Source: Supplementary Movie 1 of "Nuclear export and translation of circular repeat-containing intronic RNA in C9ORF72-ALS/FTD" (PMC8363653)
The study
The authors use single-molecule imaging to ask where RNAs carrying the GGGGCC repeat expansion of C9ORF72 intron 1, linked to ALS/FTD, are found in cells and what becomes of them.

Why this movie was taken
To follow single reporter RNAs in living human U-2 OS osteosarcoma cells stably expressing a C9ORF72 splicing reporter (exon 1, intron 1, exon 2). The movie description does not state the repeat version; from the text it is probably the one with 70 GGGGCC repeats. MS2 sites in the intron are bound by stdMCP-Halotag with JF646 dye (magenta); PP7 sites in exon 2 are bound by stdPCP-stdGFP (cyan). Unspliced RNA carries both tags, spliced intron only magenta, mature mRNA only cyan. Single merged panel; the white outline is not explained. No drug treatment is mentioned. Exposure 50 ms, 240 frames over about 12 s, clock printed. The printed scale bar reads 10 µm, but the description says 5 µm.

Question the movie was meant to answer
Where are the intron and exon signals, how do they move, and does their movement differ?

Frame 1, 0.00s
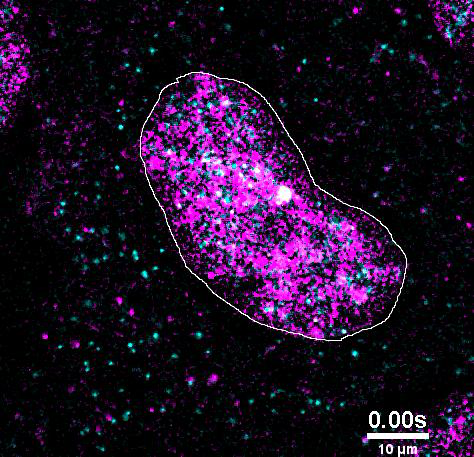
This human U-2 OS cell transcribes a C9ORF72 reporter whose intron 1 probably carries about 70 GGGGCC repeats. Normally the spliceosome joins exons 1 and 2, the mRNA is exported for translation, and the intron lariat is debranched and degraded in the nucleus. Repeat-containing introns can instead persist, and in C9ORF72 ALS/FTD they can form nuclear foci or template dipeptide-repeat proteins in the cytoplasm. MCP-Halo marks the intron and PCP-GFP the exon, so the movie can ask where each RNA goes and how freely it moves.

At the start, the nucleus, presumably what the outline traces, is crowded with MCP and holds less PCP. Some of this is probably unbound coat protein, so single nuclear RNAs and chance overlap are hard to tell apart. One large, intense spot carries both labels, most likely nascent pre-mRNAs at the reporter's transcription site, though a cluster of unspliced RNA is possible. In the cytoplasm, PCP-only spots are probably exported mRNAs. Scattered MCP-only spots suggest that some spliced introns also leave the nucleus. Motion cannot be judged yet. The described 5 µm bar gives a nucleus about 26 µm long, more plausible for U-2 OS than 50 µm.

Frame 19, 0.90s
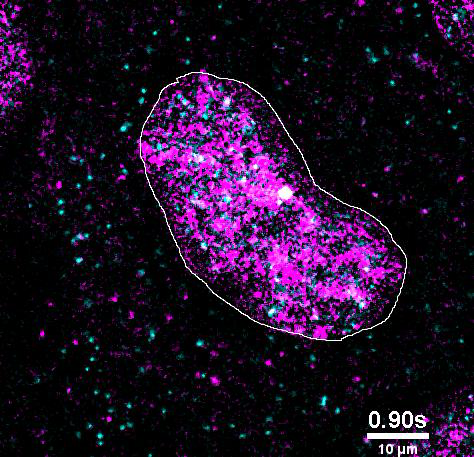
The large dual-labelled spot behaves like RNA anchored to chromatin. Over 0.9 s it moves no more than about 0.2 µm (using the 5 µm bar) and keeps both MCP and PCP, which fits nascent transcripts tethered at the gene, though a big RNA cluster would also be slow. It is not the only held RNA: fainter dual-labelled spots near the nuclear pole farther from the neighbouring cell at lower right, and close to the envelope on the side opposite the indentation, also stay in place. They may be retained unspliced RNAs or weaker transcription sites.

Around them, most of the fine nuclear pattern reshuffles from frame to frame, probably from unbound coat protein, mobile RNAs and noise, but several PCP spots also persist with no MCP above their surroundings, so they are probably spliced mRNAs moving slowly inside the nucleus. A persistent MCP-poor patch beside the large spot is possibly a nucleolus.

In the cytoplasm, MCP-only introns and PCP-only mRNAs that can be followed shift by similar amounts, typically about 0.2-0.3 µm, and others of both kinds cannot be matched. No RNA is seen leaving the nucleus.

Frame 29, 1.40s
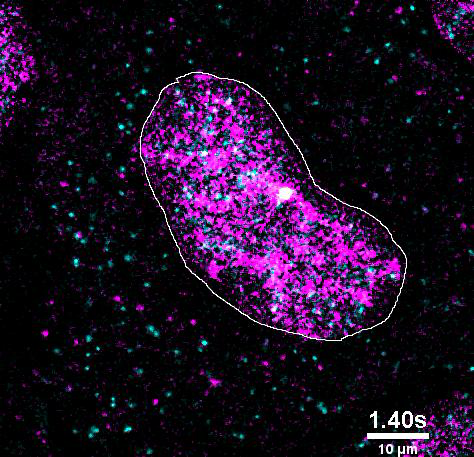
The cytoplasm holds slow-moving RNAs of both kinds, with broadly overlapping mobility. Over this half second, trackable MCP-only introns typically shift about 0.2 µm and PCP-only mRNAs about 0.25 µm; the introns include more spots that hardly move, but the ranges overlap. Ribosome-loaded β-actin mRNAs elsewhere also move slowly (PMC4764586), so some of these mRNAs may be in polysomes. Whatever slows the introns, perhaps bound proteins, crowding or ribosomes, cannot be told from motion alone. Other spots still cannot be matched, so the slowest molecules are over-represented.

In the nucleus, the large dual-labelled spot stays fixed, as expected for RNA at a gene: polymerase typically adds only tens of nucleotides in 0.5 s, so transcription would not visibly change it. A faint PCP shoulder also stays beside it, so no RNA is seen released. The weaker dual-labelled spot near the far pole keeps both its place and its brightness while the pattern around it reshuffles, which supports a bound RNA. No export is seen.

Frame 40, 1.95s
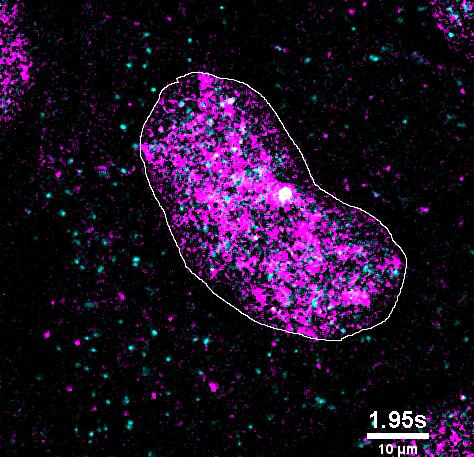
The slow cytoplasmic RNAs persist, showing that some spliced introns stay intact and local over seconds rather than drifting off at once. Left of and below the nucleus, several MCP-only introns shift only about 0.1-0.5 µm in this 0.55 s, and several PCP-only mRNAs cover similar distances. More introns than mRNAs are almost still, but the ranges overlap. Probably both kinds are large protein-RNA complexes hindered by the crowded cytoplasm; many faster spots still cannot be matched.

Just outside the nucleus, on its indented side, a faint spot carrying both labels also stays nearly in place. It may be an exported unspliced RNA, or an autofluorescent particle seen in both channels, which its stillness makes more likely.

In the nucleus, unspliced RNA is probably held at several places besides the presumed gene. The large spot remains fixed, and dual-labelled spots near the far pole, at the edge of the presumed nucleolus and close to the envelope opposite the indentation keep their positions while the pattern around them reshuffles. No export is seen.

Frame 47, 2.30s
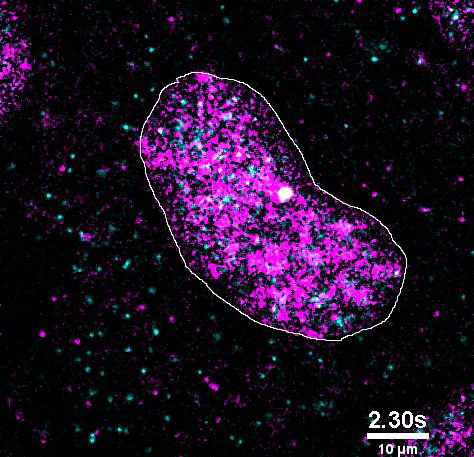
The cytoplasmic introns stay intact and local. Left of and below the nucleus, one MCP-only intron creeps about 0.3 µm toward the cell periphery over 0.35 s, one farther up the same side shifts about 0.5 µm, and others barely move. PCP-only mRNAs range from under 0.1 to about 0.8 µm, overlapping the introns. The bright intron below the nucleus now has a second MCP spot about 0.9 µm away, probably another molecule passing by.

In the nucleus, the large dual-labelled spot keeps its position and both labels, consistent with transcripts held at the gene. The PCP shoulder beside it has weakened to roughly half its strength in the first second. It may have been an RNA next to the gene that has moved off, merged with the spot or left focus; no outward path is visible, so release is not shown. The weaker spot near the far pole fades without a visible change of place, by focus or signal fluctuation or because the RNA has left. Much of the surrounding MCP-rich nucleoplasm keeps reshuffling, and no RNA is seen crossing the envelope.

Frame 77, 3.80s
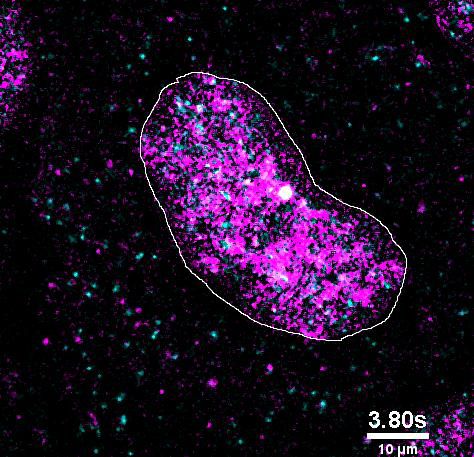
An RNA carrying both intron and exon becomes visible near the presumed gene. Late in this 1.5 s interval, by about 3.6 s, a small dual-labelled spot stands about 3 µm from the large one, toward the upper part of the nucleus, and it has dimmed again at 3.80 s. It is probably unspliced pre-mRNA that came into focus; no path links it to the large spot, which stays fixed. The MCP-poor patch beside the large spot also persists while its surroundings reshuffle, favouring a nucleolus that excludes the coat protein.

In the cytoplasm, the RNAs that can be followed over this longer time remain confined, whether intron or exon. Left of the nucleus, one MCP-only intron moves about 0.4 µm and one farther below about 0.7 µm, while another above the nucleus hardly moves. One PCP-only mRNA between this nucleus and the neighbour at upper right stays within about 0.2 µm, and one just outside the envelope moves about 0.5 µm. Such small net shifts fit large RNA-protein complexes hindered by crowding or binding, but faster RNAs still go unmatched.

Near that upper-right mRNA, a blurred patch with both labels is now an MCP and a PCP spot, probably separate RNAs that overlapped by chance. No release or export is seen.

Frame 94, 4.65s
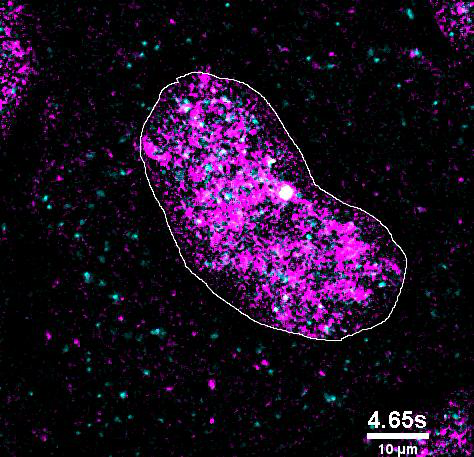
The small unspliced RNA near the presumed gene settles into view. Its dual-labelled spot, about 2.9 µm from the large one toward the upper part of the nucleus, is dim at 3.80 s, clear again by about 3.90 s, and then stays within about 0.3 µm until now. Unbound coat protein would probably blur or leave within a frame, so this is more likely an RNA carrying both intron and exon, i.e. pre-mRNA, hindered by chromatin or bound to a nuclear structure. The dual-labelled spot close to the envelope opposite the indentation also keeps its place, so this is one of several held RNAs. No path links the small spot to the large one, which stays fixed, so release from the gene is not shown.

Cytoplasmic introns remain confined: the bright one below the nucleus shifts about 0.1 µm, and others left of and below the nucleus about 0.2-0.6 µm. A PCP-only mRNA left of the nucleus probably moves about 0.7 µm, within the range of the others.

The MCP and PCP spots at upper right, which I called a chance overlap, partly overlap again, so a shared RNA or complex remains possible.

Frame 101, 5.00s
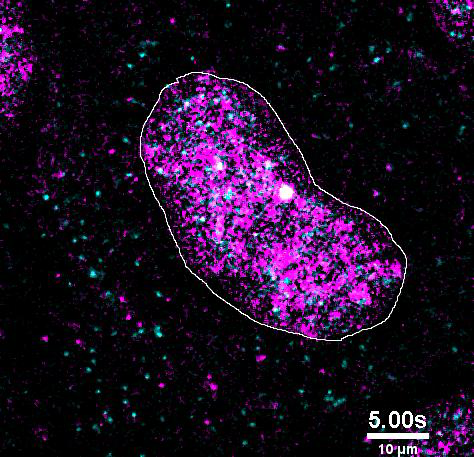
The small dual-labelled nuclear RNA persists, which supports my reading of unspliced pre-mRNA held in place. Over 0.35 s it drifts only about 0.4 µm, and although it nearly fades into the MCP-rich nucleoplasm between 4.80 and 4.90 s, it is visible again at almost the same site by 4.95 s. The dimming is probably focus or signal fluctuation; splicing would separate intron from exon and should not reverse. Chromatin or a nuclear structure probably hinders it, but its maturity is unknown. The large spot at the presumed gene stays fixed.

In the cytoplasm, both RNA kinds again move little. The bright MCP-only intron below the nucleus shifts about 0.2 µm and others 0.1-0.5 µm, while PCP-only mRNAs left of the nucleus and below it cover about 0.1-0.5 µm. These matched spots show no intron-specific slowing.

The upper-right MCP/PCP pair has blurred and dimmed, leaving its association unresolved. No export is seen.

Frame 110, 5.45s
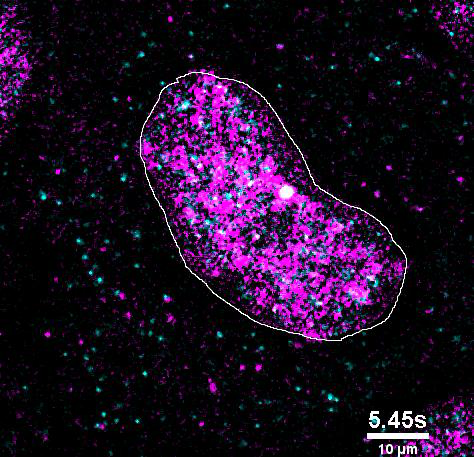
Intron RNA and mRNA remain locally hindered in the cytoplasm, with neither clearly slower. Over 0.45 s, MCP-only introns left of and above the nucleus shift about 0.1-0.4 µm, and PCP-only mRNAs range from about 0.1 µm to 0.7 µm. The bright intron below the nucleus has almost no net shift, about 0.1 µm, although it wavers by 0.2-0.3 µm between frames. A second, weaker MCP spot beside it moves from about 0.9 µm to about 0.6 µm away, so the bright spot is held while a neighbour wanders; they are probably separate introns.

In the nucleus, the small dual-labelled RNA near the presumed gene holds its place, within about 0.2 µm, until 5.40 s, but it cannot be told from the MCP-rich nucleoplasm at 5.45 s. Its earlier recovery argues for focus or signal fluctuation, but departure cannot be excluded. A dual-labelled spot at the edge of the presumed nucleolus, about 4 µm from the large spot, is steady throughout. The large spot stays fixed with both labels. No release, splicing or export is seen.

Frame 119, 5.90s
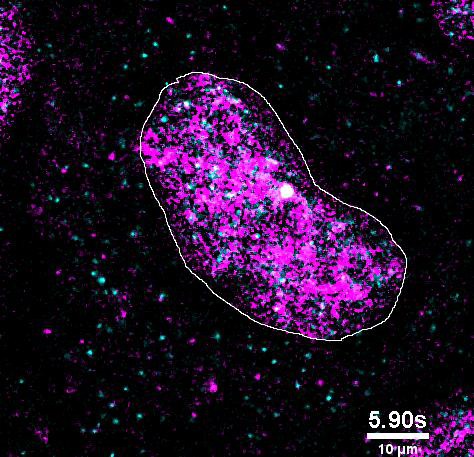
Unspliced RNA is held at more than one nuclear site. A dual-labelled spot at the edge of the presumed nucleolus, 4 µm from the large one, keeps its place within about 0.2 µm through the whole 0.45 s, as it did before, while the pattern around it reshuffles, so it is probably bound rather than diffusing. A dual-labelled streak also appears about 2.7 µm from the large fixed spot, where I lost the small RNA. It may be the same molecule, which would favour fluctuation over departure, but the gap leaves its identity uncertain.

In the cytoplasm, matched introns typically move about 0.2 µm and matched mRNAs about 0.3 µm, with overlapping ranges, though more of the introns are nearly still. The bright intron below the nucleus shifts less than 0.1 µm, so it remains held, while its companion comes and goes.

Near the upper-right neighbour, an elongated patch carrying both labels stays put for several frames, too long for motion blur, and is possibly an autofluorescent organelle. No export is seen.

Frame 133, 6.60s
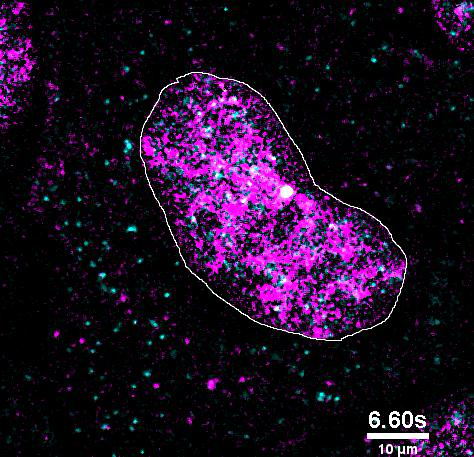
The nucleus continues to hold unspliced RNA at a few sites rather than letting it mix freely. The dual-labelled spot at the nucleolar edge stays within about 0.2 µm to about 6.55 s, which supports binding; it is faint at 6.60 s, probably by focus or signal fluctuation, though departure cannot be excluded yet. Near the presumed gene, the small spot recovers from about 6.35 s, close to the site where it was lost. Another persistent PCP spot, about 7 µm from the large fixed one, looks dual-labelled at times but has no MCP above its MCP-rich surroundings, so it is probably an mRNA rather than pre-mRNA. Spliced RNA can therefore be slow in the nucleus too.

In the cytoplasm, introns themselves differ. The bright one below the nucleus shifts only about 0.3 µm in 0.7 s, while one farther left covers about 0.8 µm in small, uneven displacements, more like hindered diffusion than steady transport. Matched PCP-only mRNAs left of the nucleus shift about 0.1-0.4 µm, so mobility varies within a class without clearly separating the two.

A PCP-only mRNA signal now lies about 1 µm outside the envelope, but no path from the nucleus is visible, so export is not shown.

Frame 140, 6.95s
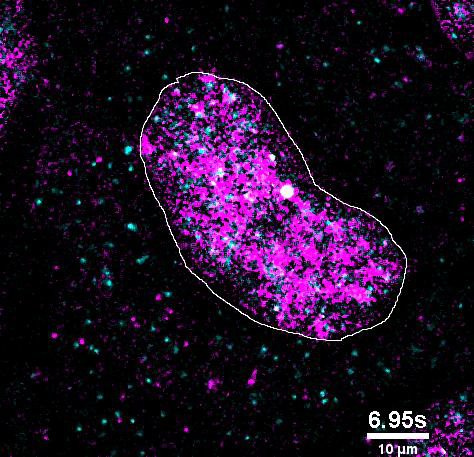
Unspliced RNA probably remains held in the nucleus near the presumed gene. A small dual-labelled spot about 3 µm from the large fixed one is faint at 6.60 s but can be followed through this 0.35 s, shifting no more than about 0.2 µm and ending brighter. It lies close to where I lost a similar RNA, so it may be the same molecule returning to focus. That favours fluctuation over departure, though the gap leaves its identity unproven.

In the cytoplasm, introns again differ from one another. The bright MCP-only intron below the nucleus hardly moves, while its neighbour shifts about 0.9 µm away and ends as a streak, perhaps blurred by fast motion within the exposure. Motor transport or a chance run of diffusion could explain this. Matched PCP-only mRNAs move about 0.2-0.4 µm; the one just outside the envelope stays there. No export is seen.

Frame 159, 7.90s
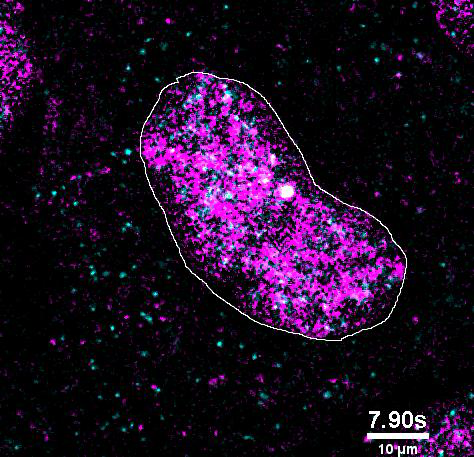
Unspliced RNA is held at several nuclear sites for about a second. The small dual-labelled spot about 3 µm from the large fixed one stays bright and keeps its place within roughly 0.1 µm, which strengthens the case for tethering. At the presumed nucleolar edge, about 4 µm from the large spot, the dual-labelled spot that had faded at 6.60 s is again visible through most of the interval, so focus or signal fluctuation is likelier than departure. It dips at 7.80 s, shows both labels again at 7.85 s and is weaker at 7.90 s. With no intron seen separating, this does not show splicing.

Cytoplasmic introns still differ: the bright one below the nucleus shifts about 0.3 µm, while one farther left drifts about 0.5 µm. PCP-only mRNAs that can be followed through the 0.95 s range from about 0.1 to 1.1 µm and typically go farther than the matched introns, about 0.7 against 0.3 µm, although the ranges overlap and only about 20 of each are followed. A 3 µm row of MCP spots left of the nucleus at 7.90 s is too long for motor movement within one exposure; probably several introns align by chance. No export is seen.

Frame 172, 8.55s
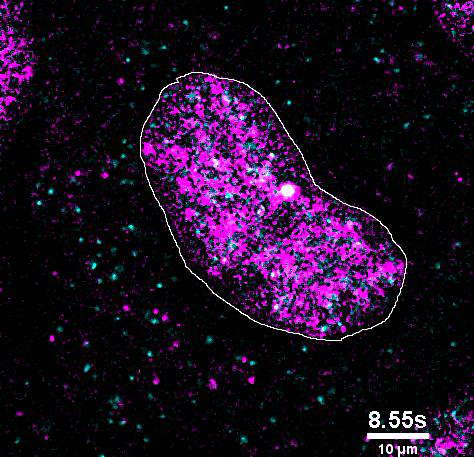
The cell keeps unspliced pre-mRNA parked near the presumed gene. The small dual-labelled RNA about 3 µm from the large fixed spot stays within roughly 0.2 µm throughout, so it has now held its site for almost 2 s despite flicker. This is strong evidence for tethering, perhaps to chromatin or a nuclear body. Other dual-labelled signals persist more briefly: one about 2 µm from the large spot until roughly 8.35 s, and one about 6 µm away from roughly 8.20 s to the end. They may be further unspliced RNAs, but chance overlap is possible.

In the cytoplasm, the bright intron below the nucleus shifts only about 0.2 µm, while the one farther left wanders and doubles back, ending about 0.3 µm from its start, which looks more like hindered diffusion than motor transport. Matched PCP-only mRNAs move about 0.3-0.6 µm, overlapping the earlier intron range.

The row of MCP spots has not kept its form; only separate spots remain, supporting chance alignment. No release, splicing or export is seen.

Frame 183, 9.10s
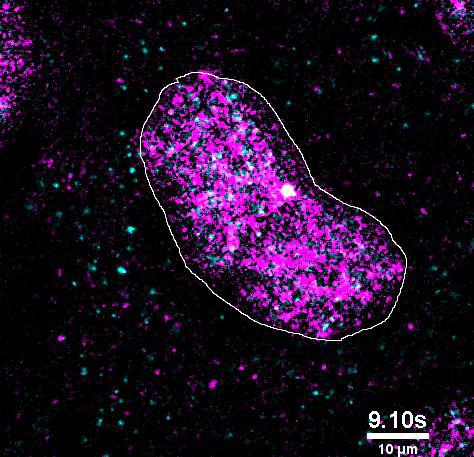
Cytoplasmic introns can be held in place and then move quickly, which suggests that confinement is local and temporary for at least some of them. Left of and below the nucleus, one MCP-only intron stays within about 0.2-0.3 µm until about 8.90 s, then shifts about 0.5 µm toward the nucleus by 9.00 s and slows again. It may have left a transient binding partner or a crowded pocket; one step is too little to call motor transport. The bright intron below the nucleus shifts only about 0.1 µm. A PCP-only mRNA left of the nucleus stays within about 0.2 µm, so being held is not specific to introns.

In the nucleus, the small dual-labelled RNA about 3 µm from the large fixed spot stays at its site to 9.10 s, varying in brightness but keeping both labels, so there is no sign of release. At the presumed nucleolar edge, about 4 µm from the large spot, a dual-labelled spot is dim at first and clear by 9.10 s, so the RNA there is probably still held and moves in and out of focus, though repeated occupancy is possible. No export is seen.

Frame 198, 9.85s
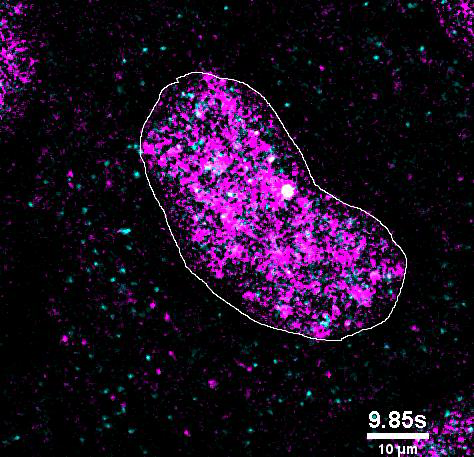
The unspliced RNA near the presumed gene stays at its site. Its dual-labelled spot, about 3 µm from the large fixed one, can be followed through the whole 0.75 s within roughly 0.3 µm and is compact at 9.70 and 9.85 s. If it is one RNA, this site has held it for about 3.5 s without a clear gap; exchange of one RNA for another in place cannot be excluded. About 2 µm deeper into the nucleus, a PCP spot also keeps its place. It looks dual-labelled in some frames, but its MCP does not exceed that of the nucleoplasm around it, so it is more likely an mRNA that is also held. The nucleolar-edge point becomes mainly PCP by 9.35 s and is lost by about 9.6 s, with no intron seen separating, so splicing is not shown.

In the cytoplasm, the bright intron below the nucleus shifts only about 0.1 µm over 0.75 s and another, farther left, about 0.3 µm. A PCP-only mRNA left of the nucleus probably shifts about 0.5 µm. The ranges still overlap, though more introns than mRNAs are nearly still. No export is seen.

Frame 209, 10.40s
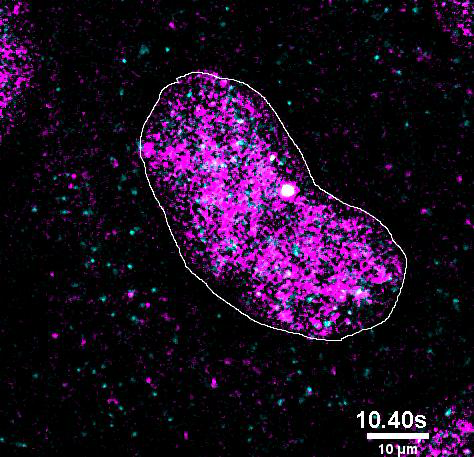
The unspliced RNA near the presumed gene looks tethered rather than repeatedly replaced. Its dual-labelled spot, about 2.9 µm from the large one, can be followed throughout this 0.55 s with little flicker. It keeps its position relative to the large spot within roughly 0.15 µm, so both are probably attached to chromatin or a stable nuclear structure. Both labels persist, giving no sign of splicing, although normal splicing can take far longer than this movie.

In the cytoplasm, the MCP-only intron that had jumped toward the nucleus now moves about 0.8 µm back toward the cell periphery. An average of roughly 1.5 µm/s is compatible with motor transport, but the change of direction fits hindered diffusion better. Close to the left side of the nucleus, another intron travels about 1.7 µm in the same time, while the bright intron below the nucleus shifts only about 0.2 µm, so introns span a wide range of mobility. PCP-only mRNAs range from almost no shift to about 0.7 µm, so mobility still overlaps between intron and mRNA. No export is seen.

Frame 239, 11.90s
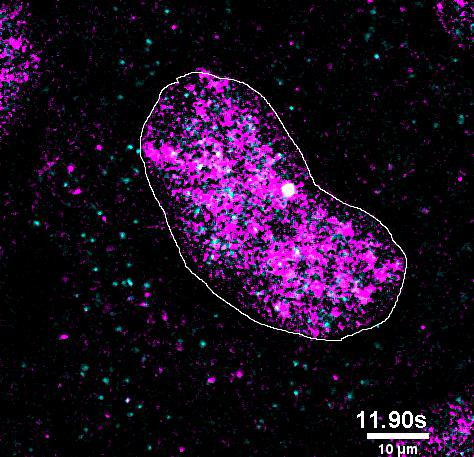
Unspliced RNA stays near the presumed gene. The small dual-labelled spot about 2.9 µm from the large one keeps its relative position within roughly 0.2 µm, becomes fainter after about 11.45 s, but can still be recognised at the same site at 11.90 s, so its weakening is more likely a fluctuation than release. That site has now held RNA for about 5.5 s without a clear loss. The large spot keeps both labels and has crept only about 0.5 µm toward the indentation since the start, slightly more than the nucleus as a whole.

In the cytoplasm left of and below the nucleus, intron and mRNA meet and part. A PCP spot overlaps an MCP spot at about 11.00-11.15 s, the two lie apart by 11.25 s, and PCP then joins another MCP spot from about 11.50 s and moves with it for 0.4 s. Labels that separate like this are probably on two RNAs that meet by chance or bind briefly, rather than on one exported pre-mRNA.

The bright intron below the nucleus shifts about 0.3 µm. The intron that had moved outward ends about 0.7 µm closer to the nucleus, which fits hindered diffusion better than sustained transport. PCP-only mRNAs near the indented side shift about 0-0.4 µm. Introns and mRNAs thus overlap in mobility among trackable spots, and export itself was never seen.

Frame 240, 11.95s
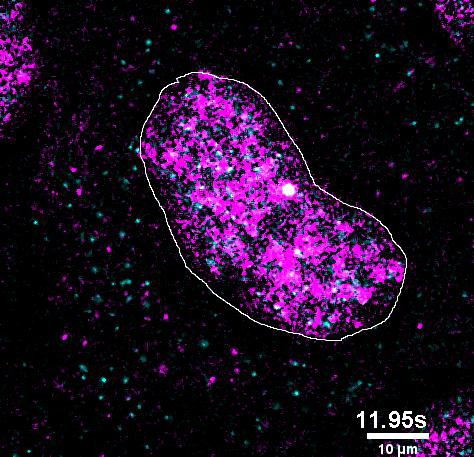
The unspliced RNA near the presumed gene is probably still tethered as the movie ends. The small dual-labelled spot lies at the same site as at 11.90 s, about 2.9 µm from the large one, which also keeps both labels. If it is one molecule, this site has held it for about 5.6 s. A second dual-labelled spot, close to the envelope about 9.5 µm from the large one, is where it was at the start of the movie, so it too is probably bound unspliced RNA or a weaker transcription site. A bright PCP spot about 5 µm from the large one hardly moves either, but its MCP does not clearly exceed the MCP-rich surroundings, so it is probably an mRNA. Being held in the nucleus is therefore not confined to unspliced RNA.

In the cytoplasm, matched MCP-only introns and PCP-only mRNAs both shift about 0-0.3 µm in 0.05 s, overlapping as before. The PCP and MCP spots that had come together below and left of the nucleus are now dim, leaving open whether they are bound to each other. Overall, spliced introns are probably present in the cytoplasm, but no molecule was seen being spliced or exported.

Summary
The cell transcribes the reporter in the nucleus, where splicing should separate intron (MCP) from exon (PCP). One intense nuclear spot carries both labels from 0.00 to 11.95 s, most likely nascent pre-mRNAs at the gene. It creeps about 0.5 µm toward the nuclear indentation, of which about 0.2 µm is shared with the rest of the nucleus; the remainder is probably local chromatin motion. About 3 µm away, a small dual-labelled spot is visible from about 3.6 s, has a gap around 5.5-6.3 s and then holds its site to the end, so it is probably tethered unspliced RNA. Other dual-labelled spots are held too: one near the envelope throughout, and one at the presumed nucleolar edge for much of the first 9.5 s. Most nuclear PCP spots that last a second or more show no MCP above their surroundings, so spliced mRNAs probably also move slowly there, although the MCP-rich background could hide a weak intron signal.

In the cytoplasm, PCP-only mRNAs and MCP-only introns are present throughout. One intron pauses, jumps about 0.5 µm (8.90-9.00 s) and later moves back. No RNA is seen being spliced, released or exported.

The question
The movie answers partly. Location is clearest: 0.00, 3.80, 5.90, 9.10 and 11.95 s all show MCP-only spots, probably spliced introns, among PCP-only mRNAs in the cytoplasm, and a dual-labelled gene spot in the nucleus. In other cells, the spliced intron rather than the pre-mRNA reaches the cytoplasm (PMC5754368). An RNA whose PP7 sites are unoccupied, or a decay fragment, could also look MCP-only. For mobility, the trackable introns and mRNAs have a similar typical diffusion, about 0.1 µm²/s, close to the slow state of β-actin mRNA elsewhere (PMC4764586). They differ in spread: roughly a fifth of intron tracks are nearly immobile against a few per cent of mRNA tracks, while the brighter, mobile introns are at least as fast as mRNAs. Some immobile spots may be debris or autofluorescence, since four dim cytoplasmic spots with both labels hardly move all movie; these were left out of the comparison. This is one cell, and the fastest molecules are lost.

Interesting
First, the small dual-labelled nuclear spot stays near the gene for about 5.6 s. It could be pre-mRNA retained at a speckle, or a second transcription site. Tethering is likely; its identity is unknown. Labelling the reporter locus and speckles while imaging, then blocking transcription, would separate these.

Second, the bright MCP-only spot below the nucleus stays within about 0.8 µm of its start for 12 s and ends about 0.2 µm from it. It may be several introns together, or one bound to a large structure. Confinement is certain; clustering is a guess. Brightness calibration and bleaching steps would count introns, and puromycin would test ribosome binding.

Third, in the cytoplasm below and left of the nucleus, a PCP spot overlaps an MCP spot (11.00-11.15 s), the two part, and PCP then travels with another MCP spot (11.50-11.90 s). This argues against one exported pre-mRNA and for separate RNAs that meet by chance or share a complex briefly. My confidence is moderate, because the field is crowded. Longer tracking at lower reporter expression, and two-colour FISH for intron and exon, would show whether such pairs are commoner than chance.

